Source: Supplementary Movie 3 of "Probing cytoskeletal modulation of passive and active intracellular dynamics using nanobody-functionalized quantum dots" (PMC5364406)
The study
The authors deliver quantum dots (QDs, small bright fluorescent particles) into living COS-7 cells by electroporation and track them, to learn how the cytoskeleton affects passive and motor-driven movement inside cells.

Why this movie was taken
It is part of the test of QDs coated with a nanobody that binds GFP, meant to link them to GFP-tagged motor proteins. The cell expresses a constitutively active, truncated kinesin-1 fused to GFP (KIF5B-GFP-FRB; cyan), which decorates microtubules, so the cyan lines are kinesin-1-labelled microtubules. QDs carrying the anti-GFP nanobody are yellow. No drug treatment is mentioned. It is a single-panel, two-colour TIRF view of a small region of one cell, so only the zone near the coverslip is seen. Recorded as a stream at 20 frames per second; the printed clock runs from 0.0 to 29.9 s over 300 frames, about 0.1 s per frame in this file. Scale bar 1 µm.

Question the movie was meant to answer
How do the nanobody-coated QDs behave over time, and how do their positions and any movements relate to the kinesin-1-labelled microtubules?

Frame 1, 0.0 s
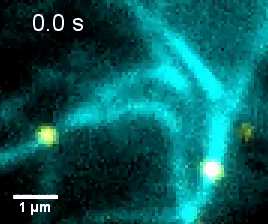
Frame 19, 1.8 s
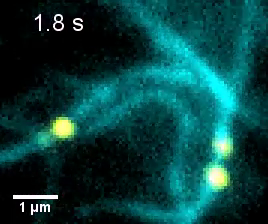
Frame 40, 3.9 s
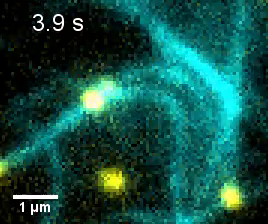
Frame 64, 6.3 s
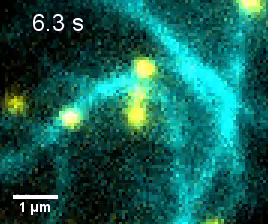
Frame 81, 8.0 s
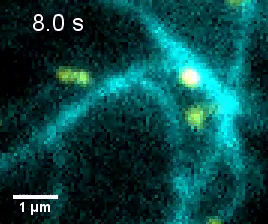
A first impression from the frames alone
Two parallel microtubules may zip together behind an advancing QD. Seen: at 1.7-1.8 s the fainter arch contains two separate lines, and the bright QD sits close to where they converge. As the QD advances (2.5, 3.4, 3.9 s), the track behind it looks like one thin line while the arms ahead remain spread. By 5.1-6.3 s most of the arch looks like a single line. Inference: a QD carrying several kinesins could grip both microtubules and pull them together as a moving crosslink. This would make the QD an active remodeller of its tracks, not only a passenger. Independent sideways drift, or one filament leaving the TIRF layer, could look the same. My earlier notes treated the change only as bending.

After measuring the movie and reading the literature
Two microtubules snap together ahead of cargo
In one event in one cell, two kinesin-coated fibres came together side by side, but most of the gap closed in about half a second ahead of the moving quantum dot, so the dot did not zip them up behind it.

First, the limits. This is one event in one cell, and no other movie opened can test it. The cause is untested: there is no force measurement, no tubulin label here and no comparison of one-motor with many-motor quantum dots (QDs).

Microtubules coated with kinesin-1 bend constantly in these cells. The first reader saw two such lines become one as a bright QD travelled along them, and proposed that the QD, carrying several motors, pulls them together like a moving zip.

The joining is real. Two lines are resolved until about frame 23 and one afterwards. Profiles show the lower line moving sideways by about 0.4 µm and meeting the upper by frame 25-26. It travels rather than fades, and signal is not lost. The rest of the field barely moves, and no frames are repeated.

The zip idea fails on timing. The lower line shifts at frame ~24-25.5 at 19 of 21 positions over 1.8 µm, while the QD is near the start of that stretch. The lines close before the QD arrives at 18 of 20 positions, and at 17-19 of 20 under twelve threshold settings. Closure spreads about three times faster than the QD. The far end closes more slowly, but still ahead. The first reader's own refuting condition is therefore met: the lines merge before the QD arrives.

Some measurements go against simple independence. In frames 1-7 the fork retreats towards the approaching QD; the QD dwells near it and restarts at frame 20.5, about 0.4 s before the snap. That order fits a QD that clamps or wedges the fork and lets go, and argues against the snap freeing the QD. But the QD had moved only about 0.15 µm by then, a second dim QD arrived at about frame 20, and it happened once. I give this 15%.

The best account is ordinary: a bowed microtubule relaxes against a neighbour. Elsewhere in the movie 21 of 23 closings had no QD within 0.5 µm, though these counts overlap and are noisy. Fast jumps are not commoner near QDs, another weak measure. Movie 4 shows kinesin-1 microtubules bending without QDs, by eye.

The source paper reports this undulation, but I found no joining of pairs in its passages, Figs 2-4 or Supplementary Figs 1-3. Pin-and-release bending is known from another cell type (PMC4790857). What is left as new is a single fast joining near a QD.

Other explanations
(1) QD as a travelling crosslinker zipping the lines behind it: under 5%. For: the line behind the QD is single; a QD carries about six GFPs by intensity ratio. Against: closure precedes the QD at 17-19 of 20 positions and spreads faster; the lines opened as the QD approached. 
(2) QD parked near the fork as clamp or wedge, its release letting the bowed line snap: 15%. For: dwell near the fork; restart before the snap (20.5 against ~24.5-25), the order a release needs; the arm near the QD shifts too (lower edge at u=-6 from 9 to 5 px). Against: n=1; the QD had moved only about 0.15 µm by the snap; a second dim QD reached the same spot at frame ~20; no measure of force. 
(3) The snap freed the QD: now unlikely (about 3%), because the restart comes first. 
(4) A kinesin-rich patch ahead (u 54-64, most frames 18-34) draws the lines together: 4%. It may be only overlapping signal. 
(5) One line leaving the TIRF layer: under 3%; the peak travels and signal is kept. 
(6) Display scaling, drift or splice: under 2%.

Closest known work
Nearest opened: PMC4790857 (passages): GFP-tubulin microtubules in LLC-PK1 cells bend against transient pinning points and relax on release. Same: bend and release. Different: tens of seconds, dynein-linked, no cargo, no partner microtubule. PMC5364406 (source, opened): same undulating kinesin-1 microtubules; no pairs joining. PMC3965211 (opened, passages): kinesin-12 crosslinks and switches microtubules in vitro, and notes kinesin-1 mostly passes intersections; not a QD, not in cells. Not opened, abstracts only: PMC9730755 (kinesin-1 clusters in bending bundles in vitro), PMC2749942 (kinesin-1 track choice in COS cells). Left as new: only one fast (about 0.4 s) sideways joining of two kinesin-1-coated lines near a QD.

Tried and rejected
Fast lateral jumps of 4 px or more near and far from QDs: 6.6% under 20 px, 10.5% at 20-40, 9.1% at 40-60, 7.3% beyond; no enrichment, but noisy, overlapping windows and colour compression near QDs (first version crashed). First pair counter missed the known event, so it is not used; the second recovers it at u=44-68 but sees almost nothing at u=10-30, where the lines are too close to resolve. Patch tracking crashed after frame 48. Two-Gaussian separations were unstable. QD tracking is approximate after frame ~50. My first draft said the QD restart coincided with the snap and that their order was unresolved; a check puts the restart first.

